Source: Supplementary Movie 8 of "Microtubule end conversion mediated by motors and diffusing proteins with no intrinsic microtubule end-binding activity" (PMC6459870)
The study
The authors use purified proteins, with no cells, to study how kinetochore proteins interact with the walls and ends of microtubules. They attach the motor domains of CENP-E, a plus-end-directed kinesin, to microbeads together with one of several microtubule-binding proteins, and compare the combinations, alongside computer modelling.

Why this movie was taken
It is the example for CENP-E motor paired with the human Ska1 complex. Beads about 1 µm across are fixed to the coverslip and coated with both GFP-tagged proteins (green). The microtubules, made from bovine brain tubulin, are stabilised with GMPCPP, labelled with HiLyte647 (red) and not fixed to the coverslip. The imaging buffer contains ATP and no soluble tubulin is added. It is a single merged epifluorescence view. The methods give one microtubule image every 4 s for this assay; no clock is printed. The movie plays 65 times faster than actual speed. Scale bar 3 µm.

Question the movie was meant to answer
How does a microtubule behave on a bead carrying CENP-E motors and Ska1, which part of it is in contact with the bead, and how does that change over time?

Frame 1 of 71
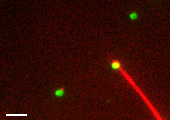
In this reconstituted kinetochore contact, CENP-E motor domains and Ska1 complexes share the surface of an immobilised bead, and their GFP marks the bead without telling the two proteins apart. CENP-E uses ATP to step toward microtubule plus ends. Because the bead cannot move, its motors should instead slide a free microtubule along its axis, minus end leading, until the plus end reaches the bead. Ska1 has no motor activity; in other work it binds and diffuses along the microtubule wall, so it could tether the polymer while adding drag. The GMPCPP lattice should barely grow or shorten, so changes in protruding length should mainly report sliding. The test is whether this pair can move the wall and then keep hold of the end, where little lattice remains to bind.

At present one bead holds a microtubule that projects to one side for at least 10 µm and runs out of view. Strong tubulin signal overlaps the bead and extends slightly past its far side, so contact lies at or near one end. Polarity is unmarked, so this could be a minus end starting its passage or a plus end already delivered. The other two beads carry no long microtubule, though one has a small tubulin speck.

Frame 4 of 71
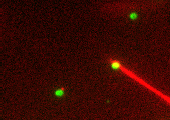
The bead keeps its grip on the microtubule while the contact lets the polymer pivot. The microtubule holds its direction for about 8 s, then swings by roughly 15–20° within the next 4 s, staying nearly straight and joined to the bead. A stiff polymer turning as a rod implies that it is held over a short region by compliant protein links. Thermal motion or fluid flow probably drives the turn, since CENP-E stepping acts mainly along the axis, though an off-axis pull from motors on the curved bead remains possible.

After the swing, a faint tubulin spur reaches perhaps half a micrometre further past the bead's far side. This could be the first sign of CENP-E sliding a leading minus end outward, but the reorientation might simply have exposed a short end already there. The other microtubule end stays out of view, so neither sliding nor polarity is settled, and this pivoting alone does not distinguish end from wall attachment.

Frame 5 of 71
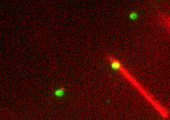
CENP-E motors now appear to be walking along the microtubule wall and sliding it through the bead contact. The faint spur beyond the bead lengthens by roughly another 0.5–1 µm in 4 s, roughly in line with the long arm, as expected if one polymer passes over the bead. This second successive extension strengthens the sliding reading over a short end merely exposed by pivoting. If so, the spur is the leading minus end, and the bead holds lattice near it rather than a delivered plus end.

The microtubule also swings most of the way back, by 10–15°, while staying attached. The reversal fits a contact that rotates freely on its links, probably including Ska1, better than a steady off-axis pull. That swing brings what looks like the far end into view, about 10 µm from the bead. It would be the trailing plus end, but its earlier position was hidden, so shortening of the long arm cannot yet be confirmed. The decisive sign will be this arm shortening as the spur grows.

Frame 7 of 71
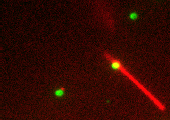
CENP-E motors are probably still sliding the microtubule through the bead contact, and both arms now support this. The long arm shortens from about 10 to 9 µm in 8 s, while the faint spur beyond the bead lengthens by roughly half a micrometre. GMPCPP-stabilised lattice should not disassemble this fast, so the bead is more likely drawing the long arm across its surface, with the trailing plus end approaching. The two changes do not match exactly, and most of the shortening comes in the first 4 s, so changing tilt could account for part of it; polarity remains inferred.

The microtubule also swings several degrees and then back, its distal part smeared into a fork midway before appearing as a single rod again. That looks like one polymer moving during exposure rather than two microtubules. The reversal favours thermal or flow-driven pivoting over a steady off-axis motor pull. Compliant links, probably including Ska1, therefore hold the wall while permitting both rotation and sliding.

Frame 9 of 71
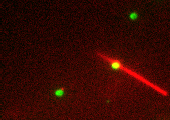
CENP-E motors are sliding the microtubule through the bead contact, and the two arms now change by matching amounts. Over 8 s the long arm shortens from about 9 to 8 µm while the faint arm beyond the bead lengthens by a similar amount, to just over 3 µm. The total stays near 11.5 µm, as expected for one stable GMPCPP polymer being moved lengthwise. This weakens the earlier worry that tilt caused the shortening. The bead therefore holds wall, and the longer arm should carry the trailing plus end, although polarity is still inferred from the direction of motion.

The rate, roughly 0.1 µm/s, is plausible for CENP-E working against drag from Ska1, but without a motor-only bead that drag remains a guess.

The microtubule also pivots. Its distal part first smears into a fan, then both arms swing about 12° together around the bead. Sliding continues through this, so compliant links probably let motors keep stepping while the polymer swivels.

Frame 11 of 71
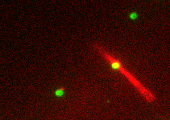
CENP-E motors keep drawing the microtubule across the bead, but the sliding is uneven. Both arms hold nearly the same length for the first 4 s; in the next 4 s the long arm drops from about 8 to just under 7 µm, while the leading arm grows from about 3 to just over 4 µm. The total stays near 11 µm, so the stable polymer is still moving lengthwise and the bead still holds its wall. The pause and advance could reflect motors working against Ska1 links that bind and release, but two intervals are too few to show this, and tilt may exaggerate the jump.

Both arms also swing about 15° together, and the trailing arm blurs into a widening fan, consistent with rapid pivoting about the bead during exposure. The contact therefore still behaves as a swivel.

A blurred tubulin patch, probably a free microtubule or fragment, appears near another bead and is gone 4 s later, so no lasting capture is seen there.

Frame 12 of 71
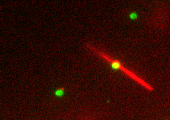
CENP-E motors keep sliding the microtubule, and the bead now holds wall near the polymer's middle. In 4 s the trailing arm shortens from just under 7 to about 6 µm, while the leading arm extends from about 4 to nearly 5 µm. The total stays near 11 µm, so the stabilised lattice is moving lengthwise rather than disassembling. This second advance of nearly 1 µm makes tilt a weaker explanation for the previous jump. Sliding has run near 0.2 µm/s since the brief pause, faster than the earlier 0.1 µm/s estimate; changing engagement of motors or Ska1 could explain this, but neither is resolved.

Both arms also rotate about 10° together around the bead, so the contact still swivels. The trailing arm sharpens into a narrow rod, whereas the leading arm stays faint and diffuse, probably because it rises out of focus. The presumed plus end remains well short of the bead, so end-holding is not yet tested.

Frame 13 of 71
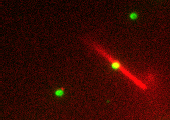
CENP-E motors continue to slide the microtubule, and its midpoint has now passed the bead. In 4 s the trailing arm shortens from about 6 to just over 5 µm, while the faint leading arm extends from about 5 to nearly 6 µm, although its dim tip makes that length less certain. The total again stays near 11 µm, as expected for stable lattice moving lengthwise.

This third advance of roughly 0.9 µm in a row keeps the speed near 0.2 µm/s. Steady motion with the bead still on the wall suggests that motors dominate, and that Ska1 links probably rebind or slide along rather than locking the lattice. At this pace the presumed plus end would reach the bead in roughly 25 s.

The polymer pivots only a few degrees, and the trailing tip broadens slightly, probably from swivelling during exposure. Diffuse tubulin signal near that tip is probably an unbound, out-of-focus microtubule; no attachment is visible.

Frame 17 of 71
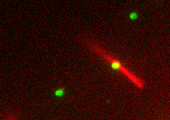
CENP-E-driven sliding has slowed almost to a halt while the bead still holds the microtubule's wall. The trailing arm shortens by about half a micrometre in the first 4 s, from just over 5 to about 4.7 µm, then stays between roughly 4.5 and 4.9 µm for the next 12 s. The leading arm also shows no lasting gain, although its faint tip makes its length uncertain. My estimate that the presumed plus end would arrive in about 25 s therefore assumed a steadiness the system lacks.

This longer stall makes the earlier brief pause look more like a real feature of the contact. Probably Ska1 links are resisting the motors, or too few motors are engaged; neither can be resolved here. The trailing arm's slight re-lengthening near the end is small enough to be tilt, so backward slipping is not shown.

The polymer still pivots by about 5°, so the contact is not rigidly locked. ATP-driven advance and free swivelling appear separable.

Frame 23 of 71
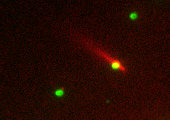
CENP-E motors have escaped the stall, and the presumed plus end is now close to the bead. The trailing arm shortens from about 4.8 to 1.4 µm over 24 s. It loses roughly 0.7 µm in the first 4 s, creeps by only about 0.3 µm over the next 12 s, then loses about 1.6 µm in 4 s and 0.9 µm in the last 4 s.

The leading arm extends too, to perhaps 8 µm. Its dim, probably out-of-focus tip makes exact matching impossible, but sliding of stable lattice still fits better than disassembly.

This second stall and release supports a contact that switches between slow and fast states. Ska1 links may bind and let go, or the number of engaged motors may change; human CENP-E motors alone also pause in other work (PMC8905165), so Ska1 is not required to explain it. A permanent block is now ruled out. The burst peaks near 0.4 µm/s, close to the roughly 0.33 µm/s known for unloaded Xenopus CENP-E (PMC7475649), as if drag had almost vanished, then falls to about 0.2 µm/s as the end approaches. Fewer motors may reach the shrinking stub, although one slower interval does not establish braking.

A short stub still projects, so the bead holds wall. Whether it can retain the end is the next test.

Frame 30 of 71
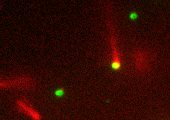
CENP-E motors have brought the trailing, presumed plus end to the bead, and the bead has kept hold of it. The stub shortens from about 1.4 to 1 µm in 4 s, then disappears into the bead's outline over the next 4 s. No lattice emerges from that side for the following 20 s, while the leading arm stays attached. The wall contact has therefore become a contact at or very near the end. The bead could still hide a few hundred nanometres of wall, so strict tip-binding is not proven.

Motors alone might run off the end. Ska1 links probably help retain it, but this bead cannot separate their contribution from CENP-E's.

The polymer now swings by roughly 60° in the last 12 s, as expected if fewer links grip a shorter segment. Flow could also contribute, since unattached microtubules drift into view at the same time. Twenty seconds is a start; durability remains to be shown.

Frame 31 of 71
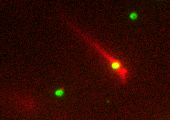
The bead keeps hold of the long microtubule at or near its presumed plus end, although new tubulin beside the bead briefly complicates that reading. The leading arm swings back by nearly 40° in 4 s, toward its earlier direction, and still extends roughly 8 µm. It looks crisper, probably because it tilts closer to the focal plane, and large swings without loss still suit a short, flexible contact.

On the opposite side, a bright, kinked piece of tubulin about 2 µm long now touches or overlaps the bead. It could be the held end slipping back out, but the leading arm shows no matching shortening, though its faint tip limits that test. The kink also fits poorly with one stiff polymer. More likely a second, free microtubule has drifted against the bead, perhaps the blurred one that lay nearby 4 s earlier and is now gone from there. Whether it binds or merely passes will decide between these readings; sustained end-holding remains provisional.

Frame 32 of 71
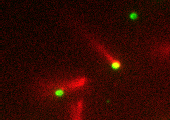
The bead still holds the long microtubule at or near its presumed plus end, and the competing reading from the last interval has failed. The kinked tubulin on the far side is gone 4 s later, and the bead's outline there is clear. Had the held end slipped back out, CENP-E would have had to pull about 2 µm in again, and the leading arm should have lengthened. It was therefore most likely a free microtubule that brushed the bead without being captured.

The leading arm's visible length instead drops from roughly 8 to 5–6 µm, with a swing of only several degrees. Nothing emerges opposite, and GMPCPP lattice should not disassemble this fast, so the distal part has probably tilted out of focus. The contact thus remains a swivel, now probably in depth too.

Blurred microtubules appear elsewhere, one overlapping or passing close to another bead. Binding there is not shown.

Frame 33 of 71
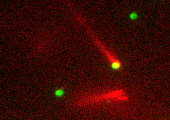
The bead still holds the long microtubule at or near its presumed plus end, and the polymer is intact. The leading arm's visible length recovers from 5–6 µm to at least 9 µm in 4 s, fading near the edge of view. GMPCPP lattice with no soluble tubulin cannot regrow that fast, so this supports the earlier reading that its distal part had tilted out of focus. The recovered length approaches the roughly 11 µm measured during sliding, as expected if nearly all the polymer now lies on one side of the bead. Nothing projects opposite, and the arm swings only about 5°, so the end contact persists while probably still swivelling in depth.

The blurred microtubule that overlapped another bead is gone from it, leaving only a small tubulin speck, so that encounter produced no lasting capture. A bright, forked smear now lies between the beads, probably one or more free microtubules moving during exposure; whether any is the same polymer cannot be told.

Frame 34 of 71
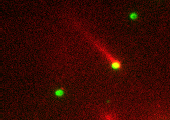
The bead still holds the long microtubule at or near its presumed plus end, now about 36 s after that end arrived. The leading arm swings only about 5° and nothing projects opposite, so CENP-E has not run off the end and the polymer has not slipped back. The arm's visible length falls from about 9 to 7 µm, but its distal part simply fades into background. After the recent loss and recovery, this is again more likely tilt out of focus than shortening. Tubulin signal still spreads slightly past one edge of the bead, so a short length of wall could remain engaged.

The free microtubules offer a useful contrast. The bright forked smear between the beads is gone within 4 s, leaving at most a blurred patch at the edge of view that may be the same material. Unattached polymers thus leave quickly while the held one stays, so protein links must be retaining it; Ska1's share remains unresolved.

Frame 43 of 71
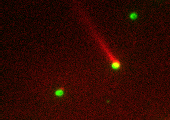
The bead keeps the microtubule at or near its presumed plus end for another 36 s, bringing the hold to about 72 s. CENP-E could have walked several micrometres of wall in that time at its earlier sliding speeds, yet no lattice emerges opposite and the leading arm stays joined to the bead. Net transport has therefore stopped without detachment. Motors may remain engaged at the end while Ska1 helps retain it, but their separate contributions are unresolved, as is any short length of wall beneath the bead.

The arm's visible length alternates between about 6 µm when diffuse and at least 9.5 µm when sharp, with one recovery in just 4 s. This strengthens tilt out of focus over loss of GMPCPP lattice. The arm also swings to one side and returns over roughly 25–30°, so the end contact still swivels. That range is narrower than some earlier swings; whether the links tightened or flow changed cannot be told. Free tubulin passes by twice without lasting capture.

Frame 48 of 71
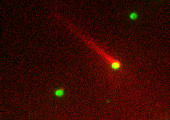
The bead still holds the microtubule at or near its presumed plus end, about 92 s after arrival, with no resumed sliding or detachment. CENP-E would have pushed out lattice on the opposite side if net transport had restarted, but none emerges. The diffuse tubulin haze there is broad rather than rod-like, so it is probably out-of-focus free polymer.

The arm swings about 20° in the first 4 s, returns over the next 8 s, then turns most of the way back again. This back-and-forth fits thermal or flow-driven swivelling on compliant links, not steady torque from the motors. Its visible length dips to roughly 6–7 µm and recovers to about 10 µm, again as expected for tilt of a stable polymer.

Blurred free tubulin passes near this bead and then near another, and each patch is gone within 4 s. The held end has outlasted such encounters many times over, which supports sustained protein-mediated retention, with Ska1's contribution still inferred.

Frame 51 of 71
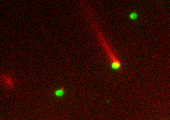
The bead continues to hold the microtubule at or near its presumed plus end, now about 104 s after arrival, so the end contact has lasted longer than the visible sliding that preceded it. The polymer swings about 20° in the first 4 s, then keeps nearly the same direction, within roughly 5°, for the next 8 s. This stop-and-go turning again suggests thermal or flow-driven swivelling, with no sustained motor torque.

The bright tubulin cap stays on the same side of the bead while the arm turns, as expected if the polymer pivots about a fixed cluster of links. Those links probably include Ska1 and CENP-E, and the cap could still hide a short length of engaged wall.

The arm remains at about 9–10 µm where it fades, and no lattice emerges opposite, so neither slipping nor renewed transport is evident. The broad haze there thins without leaving a rod, supporting out-of-focus free tubulin rather than attached polymer.

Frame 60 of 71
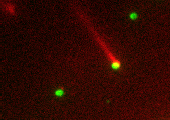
The bead retains the microtubule at or near its presumed plus end, now about 140 s after arrival, with no net transport. At the earlier sliding speeds, CENP-E could have covered more than the polymer's whole length in that time, yet the arm stays joined to the bead and no lattice emerges opposite. Even if motors keep cycling there, probably alongside Ska1, they neither run off nor push the end through.

The polymer tilts about 20° to one side over the first 12 s, returns 8 s later, then swings out again by nearly 20° and back within the last 16 s. Steps of this size in several seconds are plausible for thermal rotation of a rod about 10 µm long. Its repeated return to much the same direction suggests mild restraint, perhaps from several links, a short wall overlap or flow. Partway through, a broad tubulin haze appears beside the bead and is gone 8 s later, so passing free polymer neither displaces the held end nor is visibly captured.

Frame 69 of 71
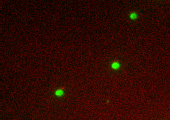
The bead has lost its microtubule: the end contact lets go between about 172 and 176 s after the presumed plus end arrived. Until then the polymer only swings back and forth by roughly 15°, with no lattice emerging opposite. Its visible length fades over the last 16 s, but no more than in earlier tilts that recovered. Both the arm and the bright cap then vanish together within 4 s, leaving the bead without a microtubule. Tilt previously hid only the distal part, and severing or slow disassembly should leave clear tubulin on the bead, so whole-polymer detachment fits best.

The retention was thus long-lived but reversible. Probably the few Ska1 and CENP-E links at the end all happened to be unbound at once; motors stepping off, flow or light damage could contribute. Free tubulin passes about 6 µm away roughly 8–12 s earlier without visible contact, so a collision is unsupported. The cap leaving with the arm suggests it belonged to this polymer, but whether it included engaged wall remains unresolved.

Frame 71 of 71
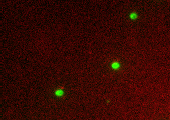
The bead stays without a microtubule for another 8 s, so the release was complete and not a brief tilt out of view: neither arm nor cap returns, and no new polymer is captured. The small tubulin speck on the neighbouring bead remains detectable, which argues against bleaching or loss of focus as the cause. The GFP picture cannot say what happened to the bead's proteins, because it is a single still repeated under the tubulin series. Loss of the protein coat, or of motor or Ska1 activity, therefore remains possible. The slightly brighter, diffuse tubulin background is probably out-of-focus free polymer; whether it includes the released one cannot be told.

Overall, CENP-E probably slid the wall across the bead in bursts and pauses, bringing the presumed plus end there, where the contact held for nearly 3 min without net transport before failing. This fits reversible end retention by motor plus Ska1, but one bead with unmarked polarity cannot assign Ska1's share or exclude a short hidden wall overlap.

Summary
CENP-E motors fixed on an immobile bead probably walk toward the microtubule's plus end, sliding the free polymer across the bead minus end first, while Ska1 probably adds links that grip without stepping. Sliding is recognisable from about 12 s. Between roughly 16 and 48 s the trailing arm shortens from about 10 to 5 µm while the leading arm lengthens, with the total near 11 µm, so stable lattice is being moved and not disassembled. Transport pauses briefly near 36 s, nearly stalls at about 52–64 s, creeps, bursts to nearly 0.4 µm/s at 80–84 s, then slows to about 0.1 µm/s as the end nears the bead. The trailing, presumed plus end reaches the bead at about 96 s. The bead then retains it for 172–176 s without visible net transport, while the polymer swivels and tilts in and out of focus. Between about 268 and 272 s the whole microtubule disappears from the bead, most likely by detaching, and none returns by the end at 280 s.

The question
The movie answers the question partly. The bead first holds the microtubule's wall, shown by arms on both sides with reciprocal length changes (frames 9–13). The polymer slides unevenly until its trailing arm disappears into the bead (frames 23–25). Contact then stays at or near that end, with one arm and nothing lasting opposite (frames 25–68), and is lost by frame 69. The change from wall to long-lived but reversible end contact is clear. Plus-end identity is inferred from CENP-E's known direction, and the bead could hide a few hundred nanometres of wall. In the study's motor-only movie, microtubules are described as gliding and detaching quickly, which fits a retention role for the partner protein. One Ska1 bead still cannot show how much of the retention Ska1 causes. The GFP picture is a still, so it does not report whether the bead kept its proteins.

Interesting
First, sliding alternates between pauses and bursts on the wall. The number of engaged motors may fluctuate, or Ska1 links may act as intermittent brakes; human CENP-E motors alone also pause in other work (PMC8905165). The fastest burst approaches the roughly 0.33 µm/s of unloaded Xenopus CENP-E (PMC7475649), so any drag seems to come and go. I am fairly confident of the unevenness, but not its cause. Varying Ska1 density and comparing motor-only beads with faster imaging would test this.

Second, the contact swivels both during sliding and after end arrival, with swings of 40–60° soon after arrival and mostly narrower ones, near 20°, later. Links may be few at first and then accumulate or rearrange. The swivelling is certain, but the tightening is weak because flow could contribute: free microtubules drift past during the largest swings. Angular fluctuations across many beads under controlled flow would test it.

Third, the end contact fails within 4 s, without visible slipping and without shortening beyond earlier tilt-related fading. All remaining links may release by chance, or light damage or loss of bead proteins may weaken them. I am fairly confident that the loss is abrupt, but not why. Lifetime distributions at different light doses, Ska1 densities and ATP levels, using polarity-marked microtubules and live GFP imaging, would separate these explanations.

